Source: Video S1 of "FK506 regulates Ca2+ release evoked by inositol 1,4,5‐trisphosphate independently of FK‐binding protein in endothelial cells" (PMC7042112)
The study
The authors image calcium in many endothelial cells at once in intact mesenteric arteries from male Sprague-Dawley rats, opened lengthwise and pinned flat with the endothelium exposed. They test how the drugs FK506 and rapamycin, which bind FK-binding proteins, affect calcium release from internal stores through IP3 receptors and ryanodine receptors.

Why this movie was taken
It is part of the basic description of the preparation, before any test drug. Cells are loaded with the calcium indicator Cal-520 (5 µM; brighter when calcium rises). Acetylcholine (ACh, 50 nM), an agonist used to activate the IP3 pathway, is added in flow (1.5 ml/min) after about 60 s of baseline; a printed label reads "ACh Added". Left: raw grayscale image. Right: the same image with a fire colour table for contrast. Widefield fluorescence, 40x objective, acquired at 10 frames per second; printed clock from 0.0 to about 199.5 s. Scale bar 50 µm.

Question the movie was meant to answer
Does calcium in the endothelial cells change when acetylcholine is added, and if so when, in which cells and with what time course?

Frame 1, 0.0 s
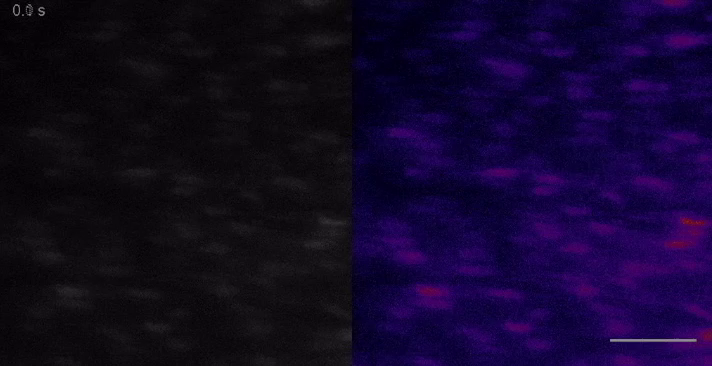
The endothelium is the single layer of cells lining this mesenteric artery, and it uses cytosolic calcium to turn blood-borne signals into control of arterial tone. In work on such arteries, acetylcholine binds muscarinic M3 receptors, Gq activates phospholipase C, and the resulting IP3 opens IP3 receptors on the endoplasmic reticulum. Released calcium can then drive nitric oxide production and open calcium-activated potassium channels, which relax the underlying muscle, while SERCA and plasma-membrane pumps restore rest and calcium entry sustains the signal. The experiment will test how many cells 50 nM acetylcholine recruits through this pathway, how soon and for how long; that sets the reference for later drugs acting on FK-binding proteins.

At this moment, before acetylcholine, the sheet appears to be at rest: Cal-520 is dim throughout, as expected when cytosolic calcium is kept low. The cells show as faint, elongated patches sharing one orientation, probably the vessel's long axis, along which flow aligns endothelium. A few cells are modestly brighter than their neighbours. They may have higher resting calcium or a spontaneous release event, but Cal-520 is a single-wavelength dye, so uneven loading, cell thickness or focus could equally explain it; only change over time will separate these.

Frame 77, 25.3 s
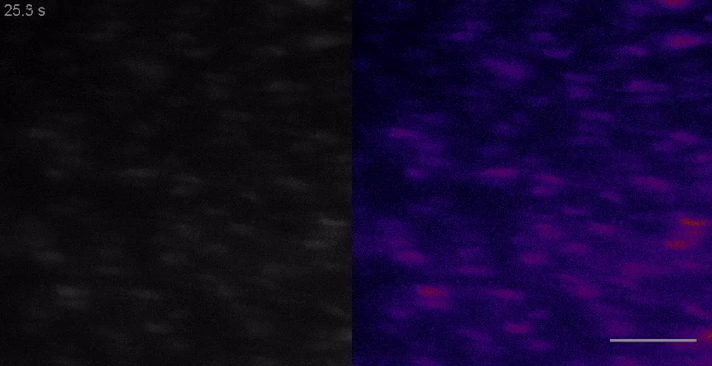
Before any acetylcholine, the endothelium is mostly at rest, but a few single cells release calcium spontaneously. A cell toward the upper right rises at about 8 s, peaks at 9.0 s and has recovered by about 13 s. A cell near the middle then produces the largest event so far: it climbs from 16 s, peaks at 17.0 s, falls most of the way by 21 s, and makes a second, smaller, double-peaked rise from about 22 to 26 s. A cell left of centre fires near 22 s, and a dim cell near the top gives small repeated rises. Fast onset with decay over a few seconds suits a burst of release from the endoplasmic reticulum, cleared by SERCA and plasma-membrane pumps. In other work on mesenteric endothelium, spontaneous release arises from IP3 receptor activity [PMC6891240]; this movie cannot exclude brief calcium entry. Adjacent cells do not follow, so each signal apparently stays within its own cell.

The cells that were brighter at the start have held steady, so spontaneous release looks unlikely for them; uneven loading, thickness, focus or a stably higher resting calcium fits better.

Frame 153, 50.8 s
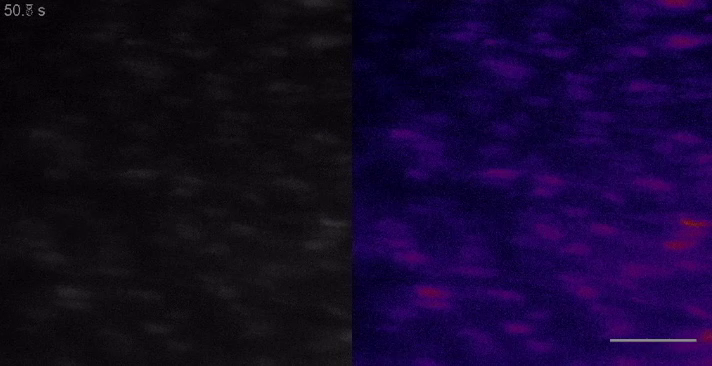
Still without acetylcholine, the endothelium stays near its resting calcium level, interrupted only by brief events in single cells. The mid-sheet cell that was modestly raised at 25.3 s has faded by 29.6 s and stays low, which supports the reading of a second, smaller transient there.

The largest new event is in a cell near the lower edge: it jumps at about 42.3 s, peaks at 42.7 s and is back near rest by about 46 s, while its neighbours do not visibly follow. The left-of-centre cell fires again at 35 s, and two dim cells, one near the top and one at the left, give small rises every 7 to 12 s or at irregular gaps. Spontaneous release therefore belongs to a minority of cells, some of them repeat firers, each on its own timing. Probably these cells sit closest to their release threshold, so that basal IP3 is enough to open their IP3 receptors, with pumps then clearing the calcium; brief entry remains possible.

The persistently brighter cells are unchanged. Acetylcholine will therefore act on a stable, mostly quiet sheet, where simultaneous rises in many cells would stand out from this sparse spontaneous activity.

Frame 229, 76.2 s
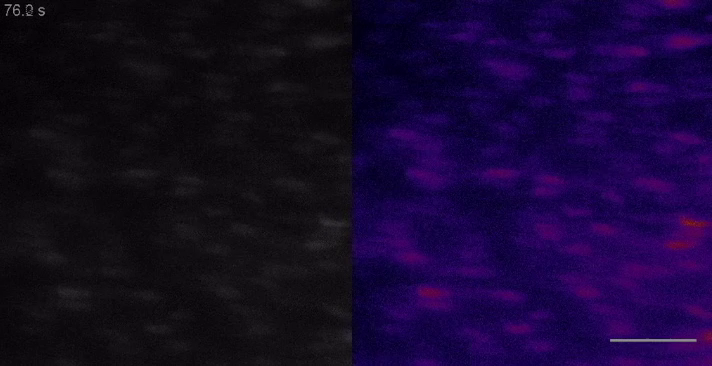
The endothelium has still not responded as a sheet, though 60 s has passed. No "ACh Added" label is visible in these frames, so acetylcholine has either not been added yet or, at 1.5 ml/min, not reached these cells at an effective concentration.

Single cells continue to release calcium independently. One at the left edge rises at 60 s, peaks near 61 s, rises again near 67 s before it has recovered, and is close to background by about 71 s: probably two overlapping releases in one cell. Toward the end, several cells fire within about 2 s. The upper-right cell that fired at 9 s peaks again at 74.0 s and is already falling at 76.2 s, while the left-of-centre repeat firer, the dim cell near the top and two others peak at about 75 to 76 s. They could be the first to sense agonist or flow, but they lie apart, and most of them had already fired during baseline, so chance overlap of spontaneous activity fits as well. Most other cells are unchanged; recruitment of many more would favour acetylcholine.

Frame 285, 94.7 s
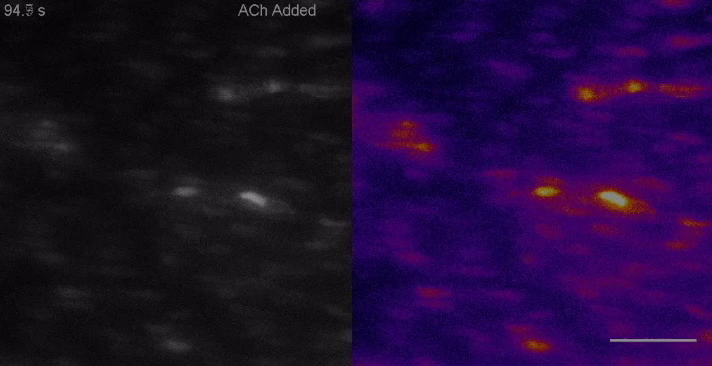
The endothelium has begun to respond to acetylcholine, with a sparse set of cells raising calcium first. Until the label appears at about 91 s there are only isolated events, including repeat firings of the left-of-centre cell near 83 s and the upper-right cell at 84 s. At about 92 s that upper-right cell and another baseline firer rise again, little different from before. From 93 s the change is new: the lower-edge cell that fired at 43 s rises and stays up, two mid-sheet cells climb to three to five times their resting signal by 94.7 s, and an end-to-end group toward the upper right and a small group at the left follow. So many large rises within 2 s, in cells mostly silent until now, favour evoked IP3 release over spontaneous activity. Flow alone at this rate can also evoke calcium signals in mesenteric endothelium [PMC5157078], so a change in flow could contribute if it came with the drug.

Most cells remain at rest: about 9 of some 85 distinguishable cell bodies are well into a rise. The responders are scattered rather than forming a front, so differing sensitivity probably sets who fires first; in carotid endothelium the more sensitive regions carry more M3 receptor [PMC4836367]. Compact bright zones within fainter cell bodies are probably the thicker perinuclear part of each cell.

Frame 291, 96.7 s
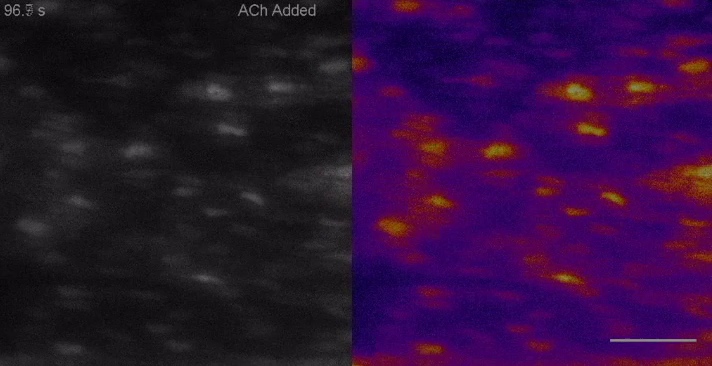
Acetylcholine recruitment is now spreading cell by cell, and the sheet is a mosaic of cells at different phases of release. New responders include cells just right of the left-hand group, below the upper-right pair and at the lower left. The first of these is faint by about 95.5 s and strong by 96.7 s, so individual rises take roughly a second. That suits regenerative release, in which calcium and IP3 together open more IP3 receptors.

Some recruits adjoin active cells, which would fit gap-junction passage of IP3 or calcium. Others light up apart from them, and no continuous wave crosses the sheet, so differing sensitivity still explains the order better.

The two early mid-sheet cells are already dimming while later cells climb. Probably their IP3 receptors are inactivating and pumps are clearing calcium, though neither is back to rest. At the right edge, a broad rise builds after about 95.9 s, perhaps spanning several cells, but widefield blur hides the boundaries.

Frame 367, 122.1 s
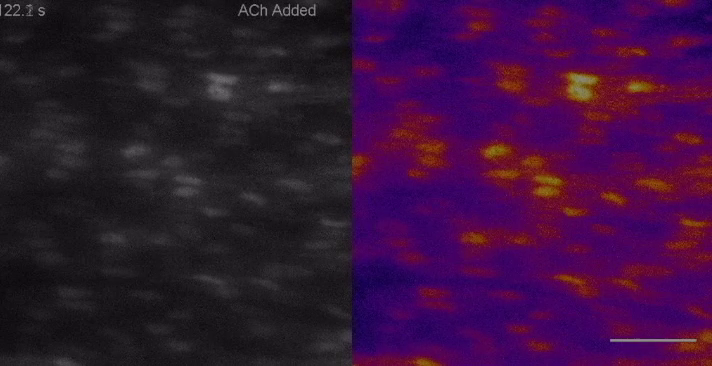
The endothelium has moved from first recruitment to a response of most of the sheet, and individual cells now release calcium repeatedly. About a quarter to a third of some 85 distinguishable cell bodies had begun to rise by 96.7 s, about 50 by 100 s and about 70 by 110 s, so recruitment takes some 10 to 15 s. The lower cell of a touching pair at the upper centre peaks near 96, 102, 108, 115 and 122 s, and a mid-sheet cell right of centre near 95, 101, 106, 112 and 118 s: sustained oscillations with periods of about 6 s. The broad right-edge rise behaves the same way, peaking at 97 s and again near 104, 111 and 117 s. Known IP3-receptor behaviour would explain this: calcium first promotes opening, then inhibits it; pumps clear the cytosol and refill the store until release restarts. Continued acetylcholine probably keeps IP3 available, with calcium entry helping refill.

The pair's upper cell fires less often, near 103, 113 and 122 s; it stays faint when its partner peaks at 108 s, yet both are bright at 122 s, so any coupling does not enforce synchrony. Between peaks, most cells stay above their resting level, perhaps through entry or ongoing release.

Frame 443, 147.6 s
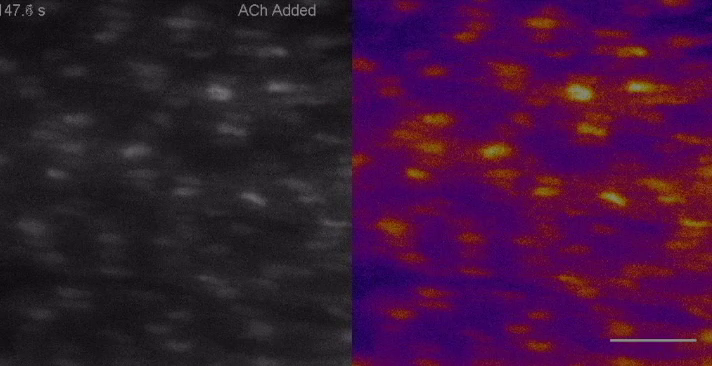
About 56 s after the acetylcholine label appeared, the endothelium is still responding, its average signal creeping up rather than declining, and individual cells are settling into distinct calcium patterns. The lower cell of the upper-centre pair keeps its rhythm, peaking near 128, 135, 141 s and again at 147.6 s, a cycle of 6 to 7 s. Such regularity fits repeated IP3-receptor release, inactivation and recovery. Its partner gives smaller peaks near 133 and 141 s, so the two coincide once and otherwise differ.

The cell to the pair's right has changed mode. It swung fully every 6 s until about 113 s; now it stays high with only shallow ripples, and the two mid-sheet early responders have also flattened. Perhaps release has become nearly continuous as IP3 builds up, or calcium entry balances pumping. Mid-right cells that are strong at 130.6 s fire again after about 7 to 12 s, and the cell below the pair peaks near 132, 139 and 148 s. Differences in IP3 production, receptor number or store refilling could set these separate rates. Staggered firing would probably keep the sheet's total vasodilator output steadier than any one cell's calcium.

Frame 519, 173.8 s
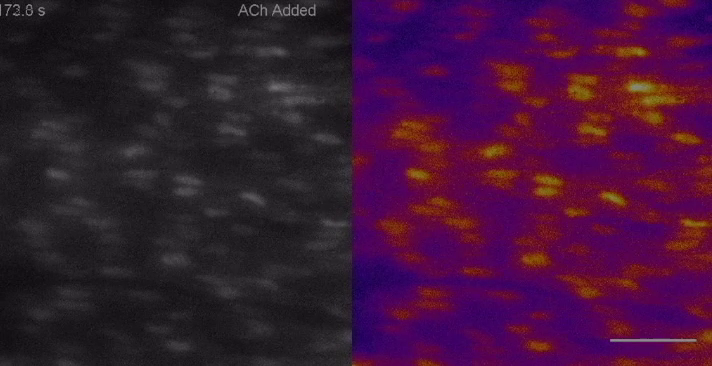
About 82 s after the label appeared, the endothelium is still responding to acetylcholine. Active cells remain widespread, and each keeps its own timing, so IP3 supply and store refilling are probably still supporting repeated release.

The lower cell of the upper-centre pair peaks near 148, 156, 163 and 171 s. Its cycle has stretched from 6 to 7 s toward 8 s, and its last two peaks are smaller. Its partner peaks near 151, 161 and 170 s, between its neighbour's peaks at first and almost together with it at the end, again showing that contact does not impose a fixed phase.

Just below the pair's persistently high right-hand neighbour, another cell rises at about 148, 156, 165 and 173 s and falls between, a steady cycle of 8 to 9 s. A mid-right cell fires at about 161 and 168 s, close to 7 s apart. Each cell thus has its own rate and keeps it roughly from cycle to cycle, as expected if IP3 level and store refilling are set within the cell. Smaller later peaks in the pair's lower cell could reflect partial store depletion or receptor inactivation, but the sheet shows no matching general decline.

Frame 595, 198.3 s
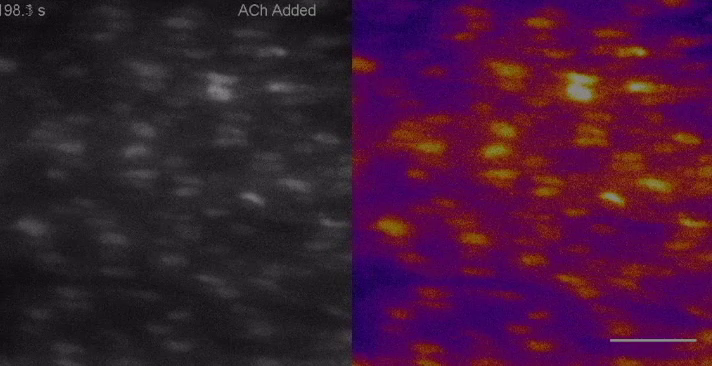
About 107 s after the label appeared, and almost at the end of the recording, the endothelium is still oscillating. Acetylcholine signalling has therefore not run down, and stores probably refill between releases.

The lower cell of the upper-centre pair peaks near 177, 184, 190 and 198 s, the first and last as large as any before. These large peaks argue against the lasting store depletion or receptor inactivation I suggested earlier. Its partner peaks near 179, 187 and 198 s, so the two coincide only at the last peak, by chance or through weak coupling.

The persistently high right-hand neighbour stays high, while the cell just below it keeps its cycle, rising near 180, 188 and, strongly, 195 s. A mid-right cell fires briefly near 185 s. After a quiet moment near 194 s, many cells happen to peak together at 196 to 198 s, giving the highest average signal of the recording; independent cycles can line up by chance to this extent, so it need not mean coordination.

Overall, acetylcholine recruited scattered cells within about 3 s of the label and most cells within about 15 to 20 s, then sustained asynchronous, cell-specific release. Without washout, recovery remains untested.

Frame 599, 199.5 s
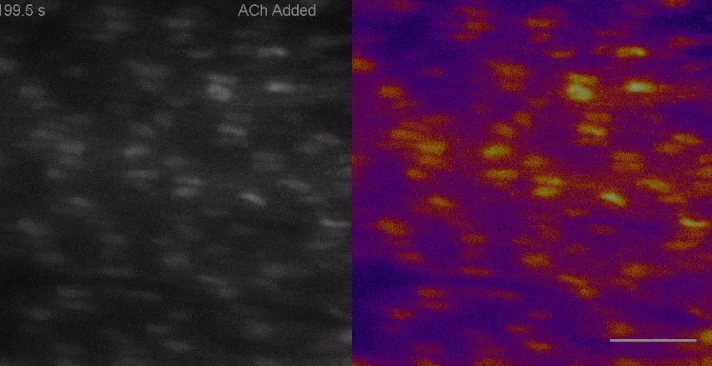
In the last 1.2 s before the recording ends, the endothelium is still exchanging active cells: more recover than begin, so the coincidence of peaks near 198 s is already breaking up. A cell near the upper left starts to rise at 198.3 s, is clearly raised by 198.8 s and then holds. Others rise below the left-hand group and in the lower right. Meanwhile, a cell at the lower left, another right of centre and both members of the upper-centre pair fade gradually, yet remain well above rest at 199.5 s.

The upper-left rise takes a little under a second, while the fading cells lose only a third to a half of their rise in a similar time. Rapid onset with slower decay fits regenerative IP3-receptor opening, followed by receptor inactivation and clearance by SERCA and membrane pumps, though dye kinetics may add some lag.

The pair declines together, its upper cell more completely, so coincident firing still need not mean equal recovery. Their persistently high right-hand neighbour barely changes, supporting cell-specific balances between calcium supply and removal.

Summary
The arterial endothelium keeps resting calcium low and responds to acetylcholine. From known work, M3 receptors drive IP3 production, IP3 receptors release stored calcium, and pumps remove it, while entry helps refill stores. Before the label the sheet was mostly quiet, but about a dozen cells fired brief spontaneous events, several of them repeatedly and somewhat more often after 70 s; other work finds such events in about a fifth of mesenteric cells per minute [PMC5157078]. The acetylcholine label appeared at about 91 s. New, large rises began at 93 s; of some 85 distinguishable cell bodies about 9 were rising by 94.7 s, 26 by 96.7 s, 50 by 100 s and 70 by 110 s, with no wave crossing the sheet. Most cells then oscillated with periods of roughly 6 to 12 s, out of step, above their resting level throughout. Some, such as the pair's right-hand neighbour, changed from full swings to a high, rippling plateau. The average signal kept rising slowly until about 140 s and had not declined by the end. Repeated IP3-receptor opening, inactivation and store refilling probably explains the pattern, but Cal-520 reports only the resulting calcium.

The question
Yes: endothelial calcium rises after acetylcholine. The frames at 0.0 and 76.2 s show the quiet baseline, with occasional single-cell events; those at 94.7 and 96.7 s show onset 2 to 4 s after the label; those at 173 and 199.5 s show lasting, widespread activity. Most cells respond (about 75 of 85), with first rises spread over some 15 s and each cell keeping its own course: mainly oscillating, some becoming sustained. The movie answers when and with what time course clearly, relative to the label; blurred boundaries make the cell count approximate. True arrival of drug is unknown. Flow at 1.5 ml/min can itself evoke calcium signals in this endothelium, through acetylcholine released by the cells [PMC5157078], and neither a flow-only control nor washout is shown.

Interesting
1. Cells that fired spontaneously responded early: their first evoked rises came about 2 s before those of the sheet as a whole (median 96 versus 98 s), whereas resting brightness predicted neither onset nor size. Basal IP3 or receptor sensitivity may poise some cells near threshold. Moderate confidence, from about a dozen cells in one artery, two of which fired at 92 s much as before. Test by lowering basal IP3 with a phospholipase C blocker and comparing spontaneous rate with response rank.

2. Early responders oscillate faster: onset time and period rise together across cells (rank correlation about 0.6), and early cells also keep a higher level between peaks late on. One sensitivity, perhaps M3 density, could set delay, rate and plateau. Moderate confidence. In carotid arteries sensitive regions carry more M3 receptor and response patterns repeat on re-stimulation [PMC4836367]. Test with a dose series in the same cells: raising the dose should shorten the period and push oscillating cells to a plateau.

3. Touching cells keep different timing. The upper-centre pair cycles at about 7 and 8 to 10 s and coincides only sometimes, and cells farther apart show no correlation. Coupling may be too weak to synchronise release, or cell-intrinsic cycles may dominate. High confidence for asynchrony, low for cause. Test by uncaging IP3 in one cell, with and without gap-junction block.

